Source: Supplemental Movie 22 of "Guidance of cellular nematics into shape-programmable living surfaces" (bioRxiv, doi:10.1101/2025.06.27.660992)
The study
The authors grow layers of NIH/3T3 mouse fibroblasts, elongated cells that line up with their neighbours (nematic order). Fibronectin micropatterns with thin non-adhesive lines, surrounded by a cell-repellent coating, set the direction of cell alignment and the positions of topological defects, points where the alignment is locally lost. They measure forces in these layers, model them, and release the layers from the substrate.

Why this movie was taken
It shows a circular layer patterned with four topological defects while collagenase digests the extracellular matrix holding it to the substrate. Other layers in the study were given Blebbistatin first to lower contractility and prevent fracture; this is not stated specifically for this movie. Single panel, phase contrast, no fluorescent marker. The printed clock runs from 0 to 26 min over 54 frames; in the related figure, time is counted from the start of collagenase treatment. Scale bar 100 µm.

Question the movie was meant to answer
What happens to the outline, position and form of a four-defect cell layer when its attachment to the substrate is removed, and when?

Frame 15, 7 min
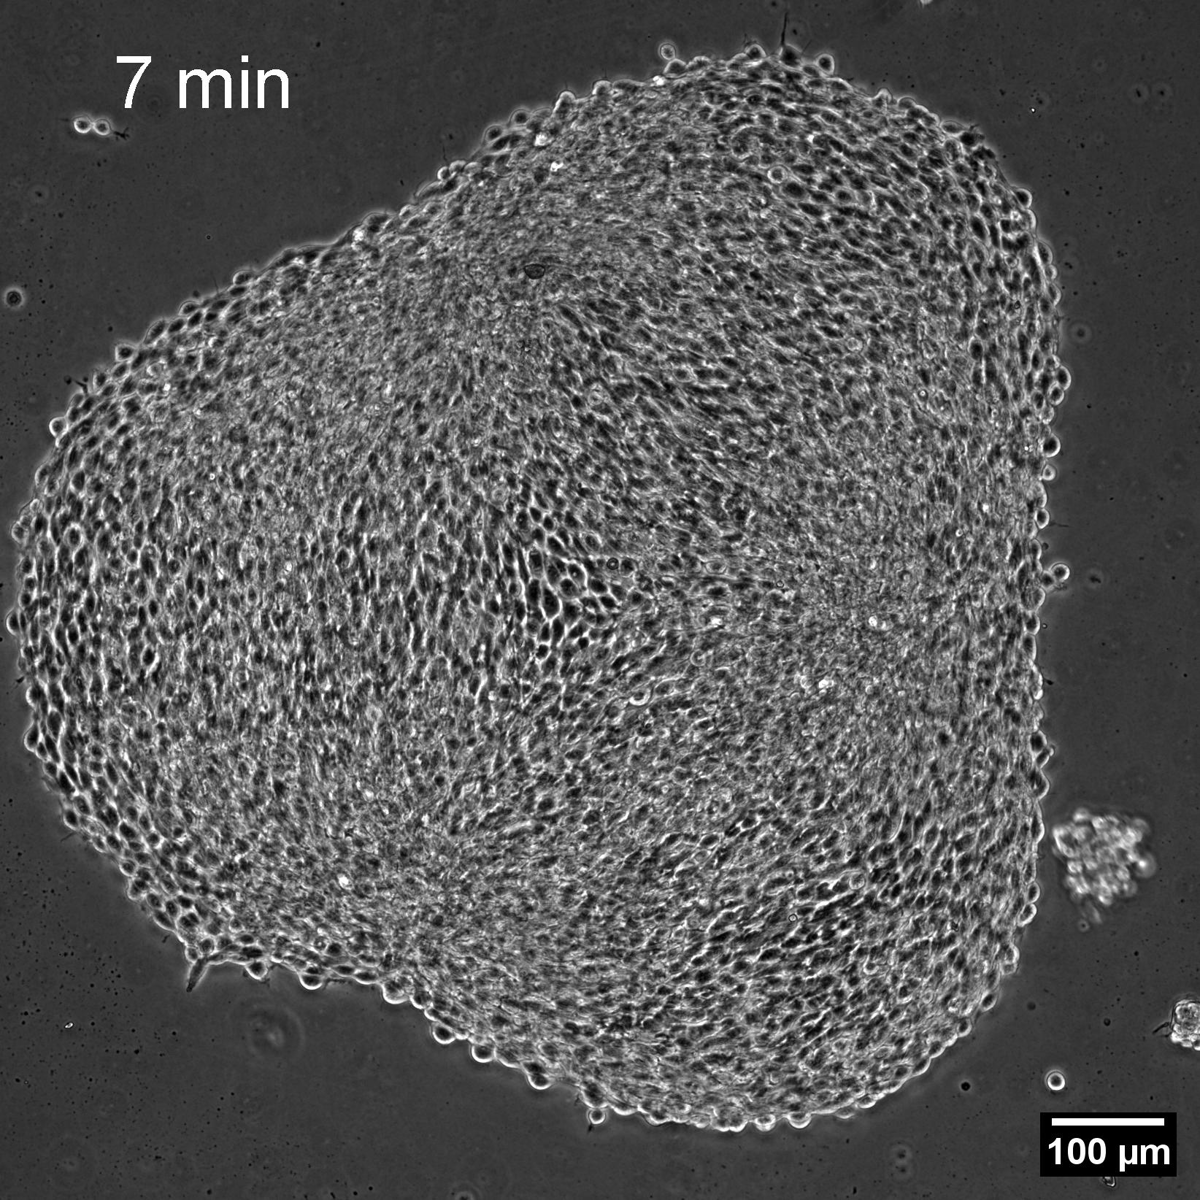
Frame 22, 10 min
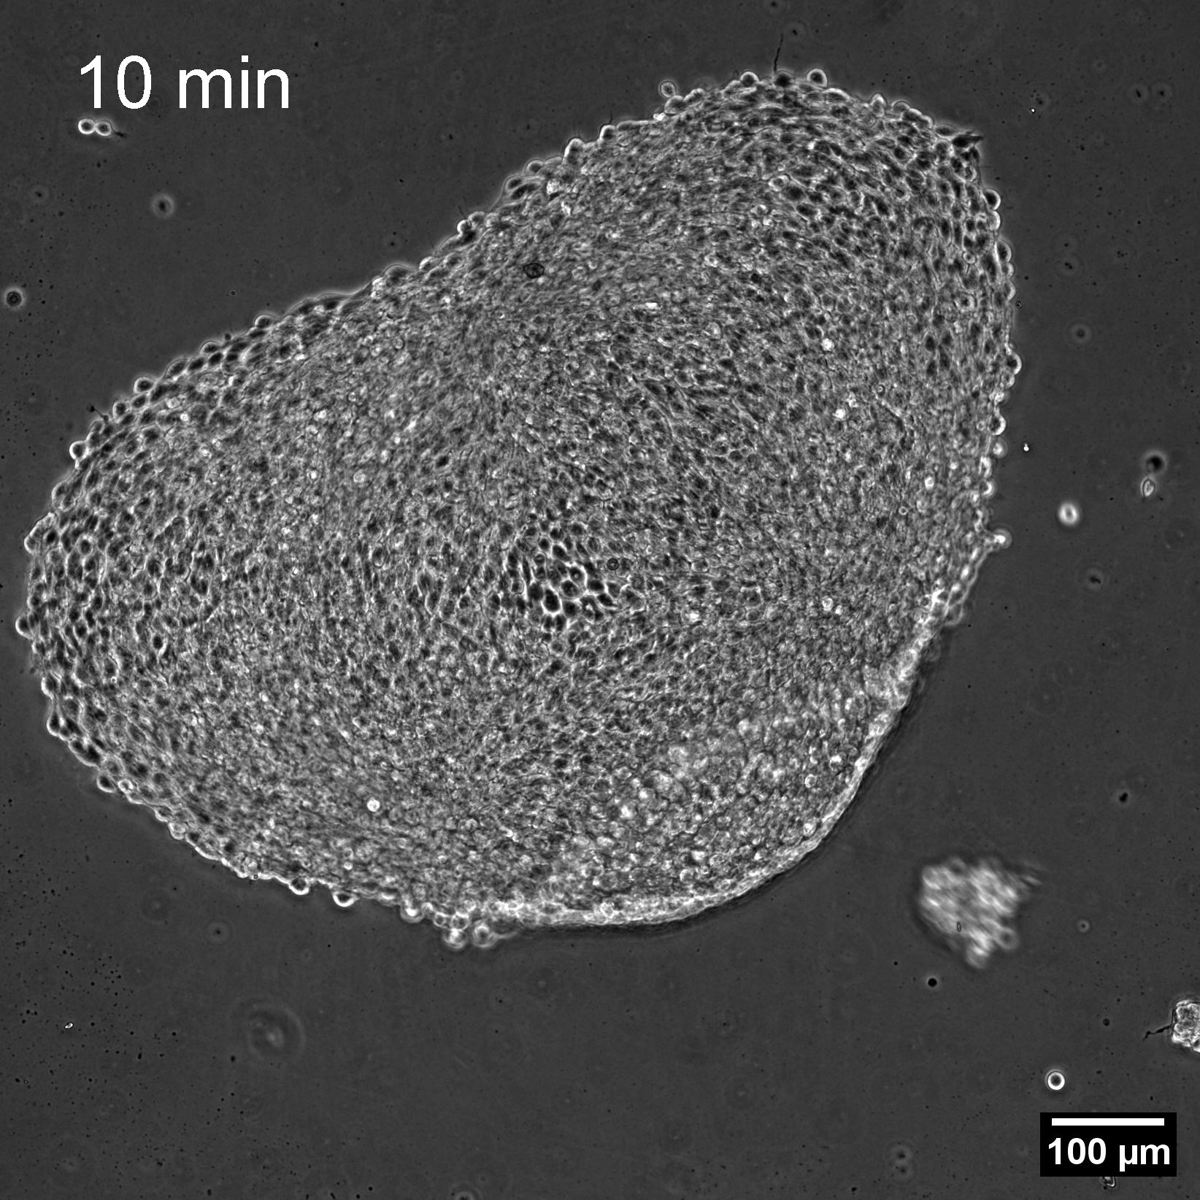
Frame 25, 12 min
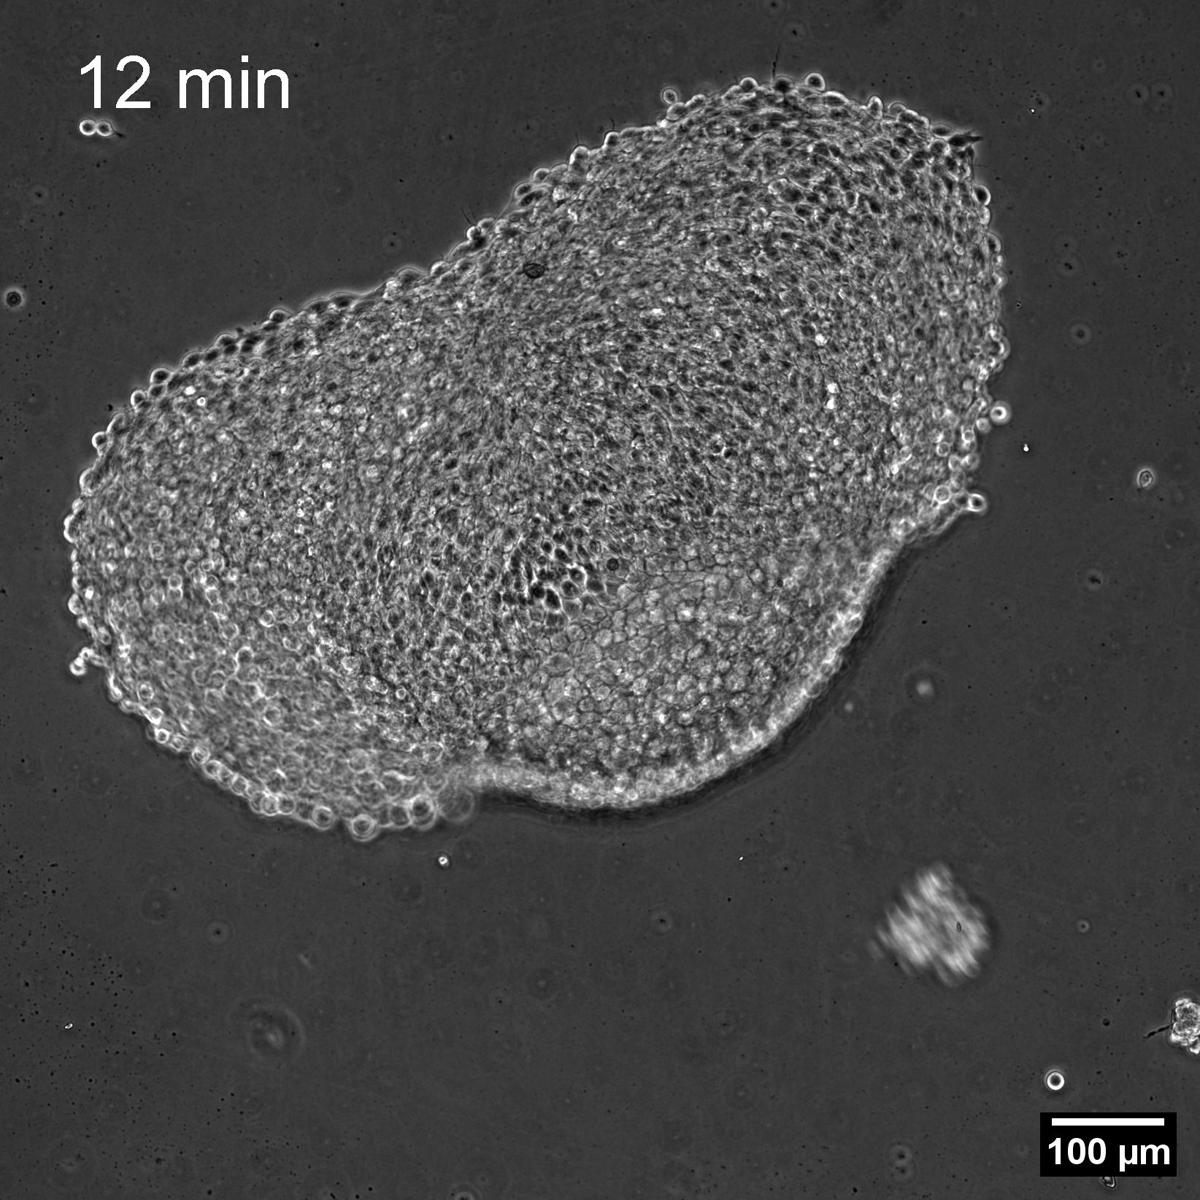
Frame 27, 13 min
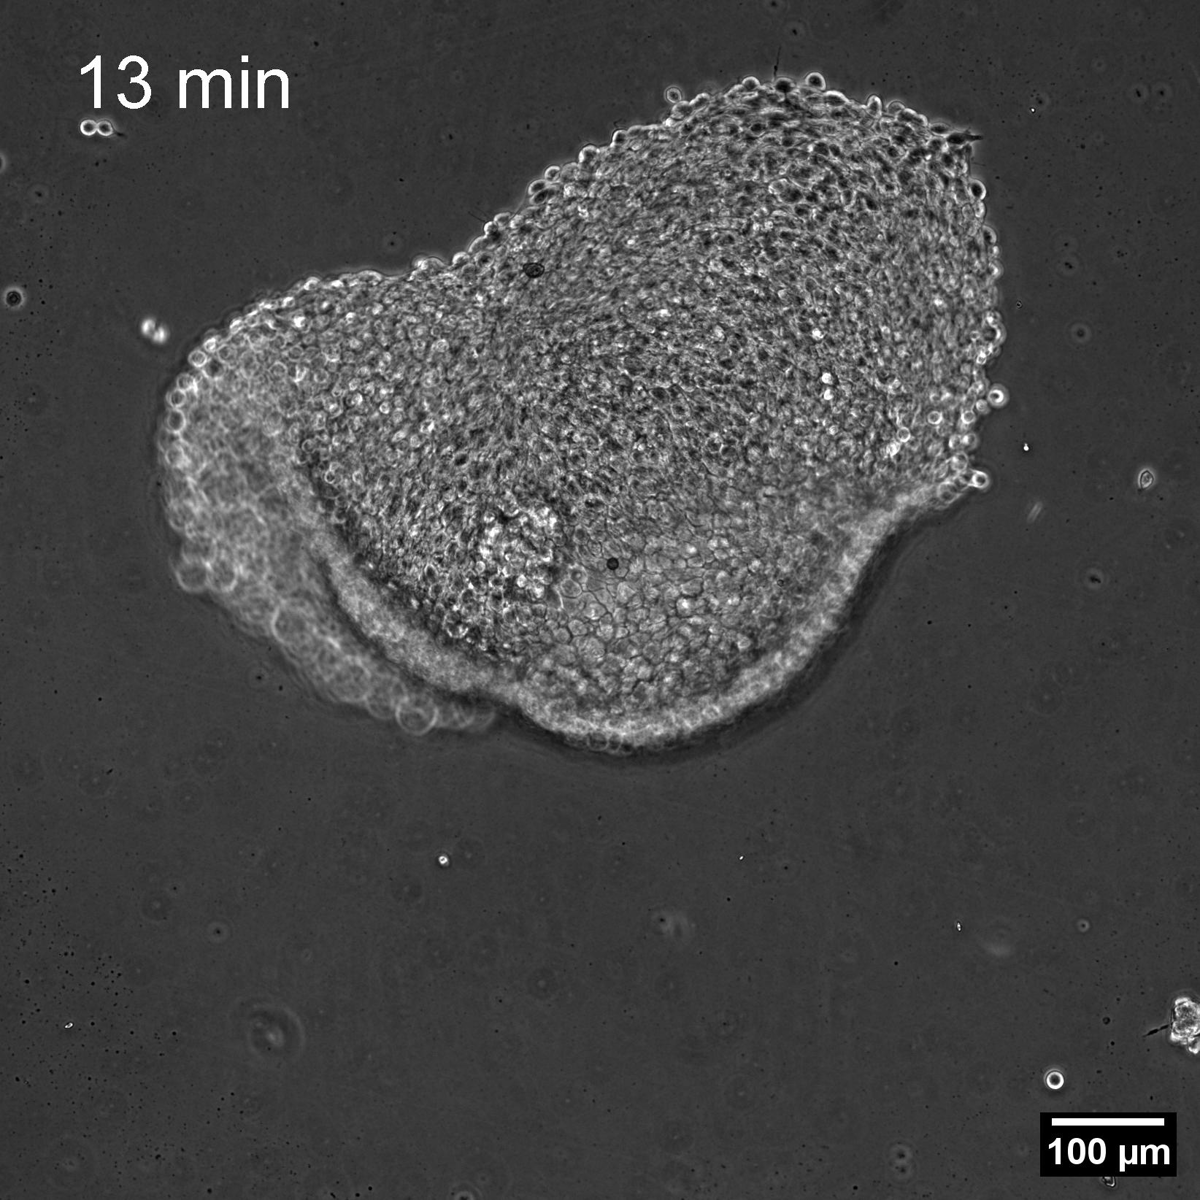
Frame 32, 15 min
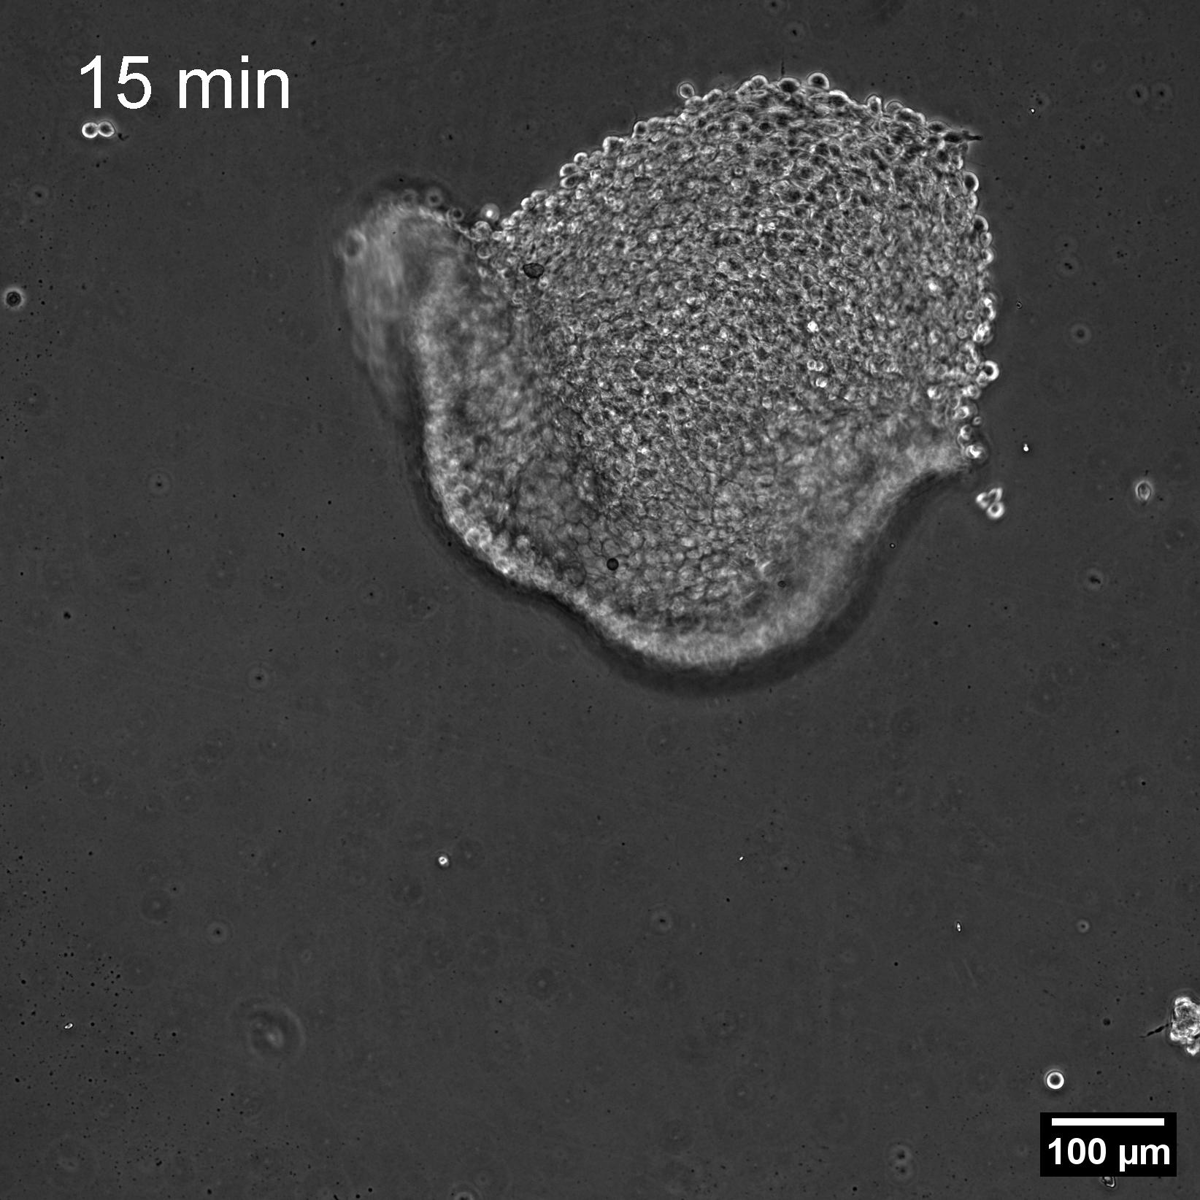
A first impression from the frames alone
The first crease runs roughly parallel to the cells' long axis. Seen: cells in the first lobe run roughly along the local rim, and its crease at 8-10 min runs in about the same direction. The second lobe's crease starts oblique and ends closer to its cell axis. Inference: if cells simply shortened along their length more on one face than the other, curvature should follow the cell axis and the crease should lie across the cells. A crease along the cells instead suggests shortening of the tangentially aligned rim like a drawstring, or bending that follows the easier direction or the shape of the lobe. This would link in-plane order to cup formation.

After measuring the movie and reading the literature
First fold runs along cells and rim alike
When a patterned sheet of elongated fibroblasts is released from its dish, its first fold runs along the cells, but the cells there also run along the rim; across the folds measured in four layers groups only about half lie along the cells, and folds near the edge follow the edge more often than the cells.

What fails comes first. The broader idea, that creases run along the cells, holds for 7 of 14 creases scored in four movies. In this movie it holds for 1 of 2. The tests needed to show a cause (3D shape, actin and myosin, adhesion during release, repeat four-defect layers) cannot be run on these files.

The layer is a disc with a central -1/2 defect and three +1/2 defects near the rim; between them lie three lobes whose cells run along the rim (Fig 3B). On release the lower-right lobe folds over itself at about 8-9 min and the left lobe follows at 12-14 min.

The reader is right about the first crease. When it appears it is 7-8° from the cells just inside it, and only 1.7% of copies placed elsewhere do as well. But it is also 7° from the rim. Cells, rim and lobe share one direction, so this lobe cannot say which one the fold follows. The second crease is oblique, about 27-52° depending on method. That it later turns towards the cells is not shown.

Other movies pull in both directions. In the head-to-head six-defect layer (S26), 4 of 4 interior creases follow the whorled cells, and 2 of them lie far from the nearest rim's direction. In S19 the ring crosses upright cells at 81-84° while following the rim, and in S21 four of five creases are 22-71° from the cells. Of nine near-rim creases with both angles, 8 are within 20° of the rim and 2 within 20° of the cells. One caution is that cells at the crease itself cannot be read, and some rims began with tangential cells.

The mechanism proposed is close to the authors' own. They attribute shape to tension along the cells in a thin sheet, reject active bending, and derive a cone from contractile circles; their simulation raises these lobes. A rim drawstring as such is not shown: their mean four-defect tension is weak near the rim. The nearest paper I opened, PMC13274700, gives the same shortening argument for released 3T3 sheets and treats edge rolling as random. What remains new is a set of crease angles.

I conclude that the first crease is an expected result in a geometry that cannot discriminate (55% for shortening along the cells as its main cause). That near-rim folds follow the edge rather than the cells is a lead at 25%, not a finding.

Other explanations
1. Near-rim folds follow the free rim whatever the cells do. For: 8 of 9 near-rim creases within 20° of the rim, including S19 top (6° from rim, 81-84° from cells) and S21 lower-right bottom (5° from rim, 48-71° from cells). Against: the second crease here (29°); cells at the crease itself cannot be read, and some rims began with a tangential band. It does not cover S26's upper-right creases. About 60% as a contributor to near-rim creases.

2. Detachment front and residual anchoring. For: lobes lift in turn while the upper right stays attached; the second crease is oblique. Against: adhesion not imaged. About 60% for the second lobe, 25% for the first.

3. Active bending along the cell axis. It predicts a crease across cells: disfavoured by the first lobe and S26, and rejected by the authors, but S19 top is across the cells. That crossing is not special: 24% of moved copies are at least as perpendicular. About 10%.

4. Easier passive bending across cells. Predicts the same parallel crease; not excluded. The authors' elasticity is isotropic and still folds. About 20%.

5. Optical artefact. The margin defocuses, then lies back over the sheet with a smooth dark edge: under 5%.

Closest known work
PMC13274700 (opened, passages read), Actuation of Cell Layers in Three Dimensions: same cells (NIH-3T3), greatest contraction along the director on release, and the same circumference-against-radius argument for mounds around +1 defects. It notes that margins roll or fold randomly, ascribed to liquid flow and floppiness. Different: +1/-1 arrays, spontaneous peeling. Left as new: only the crease-to-cell and crease-to-rim angles.
Abstracts only, not opened: PMC4893188 (director fields encode Gaussian curvature in liquid crystal solids); PMC6018151 (contractile actomyosin sheets buckle, contraction starting at the boundary); PMC10019763 (contractile nematic myoblast sheets form crisscross bilayers).

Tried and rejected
Block matching of crease material to frame 1 as main evidence (q 0.22-0.46 at onset). Lab-fixed director for late creases, since tissue moves. S19 lower right: 13-61° depending on distance, coherence about 0.2. S24 corners: 16-58° with coherence mostly 0.1-0.2, 19-28° from the rim. S21 upper-right crease-to-rim (40.5°): discarded, its mask box reaches the inset. S26 frame-38 angles: poor match for the upper-right whorl (q 0.18-0.20). S26 upper-right matches are weak even at frame 41 (q 0.38-0.43). Moved-copy test on S19 top: does not discriminate (mean 70°). Two searches for crease angle relative to cell alignment found none in titles and abstracts. Not possible here: 3D shape, actin or myosin, adhesion maps, other four-defect layers.

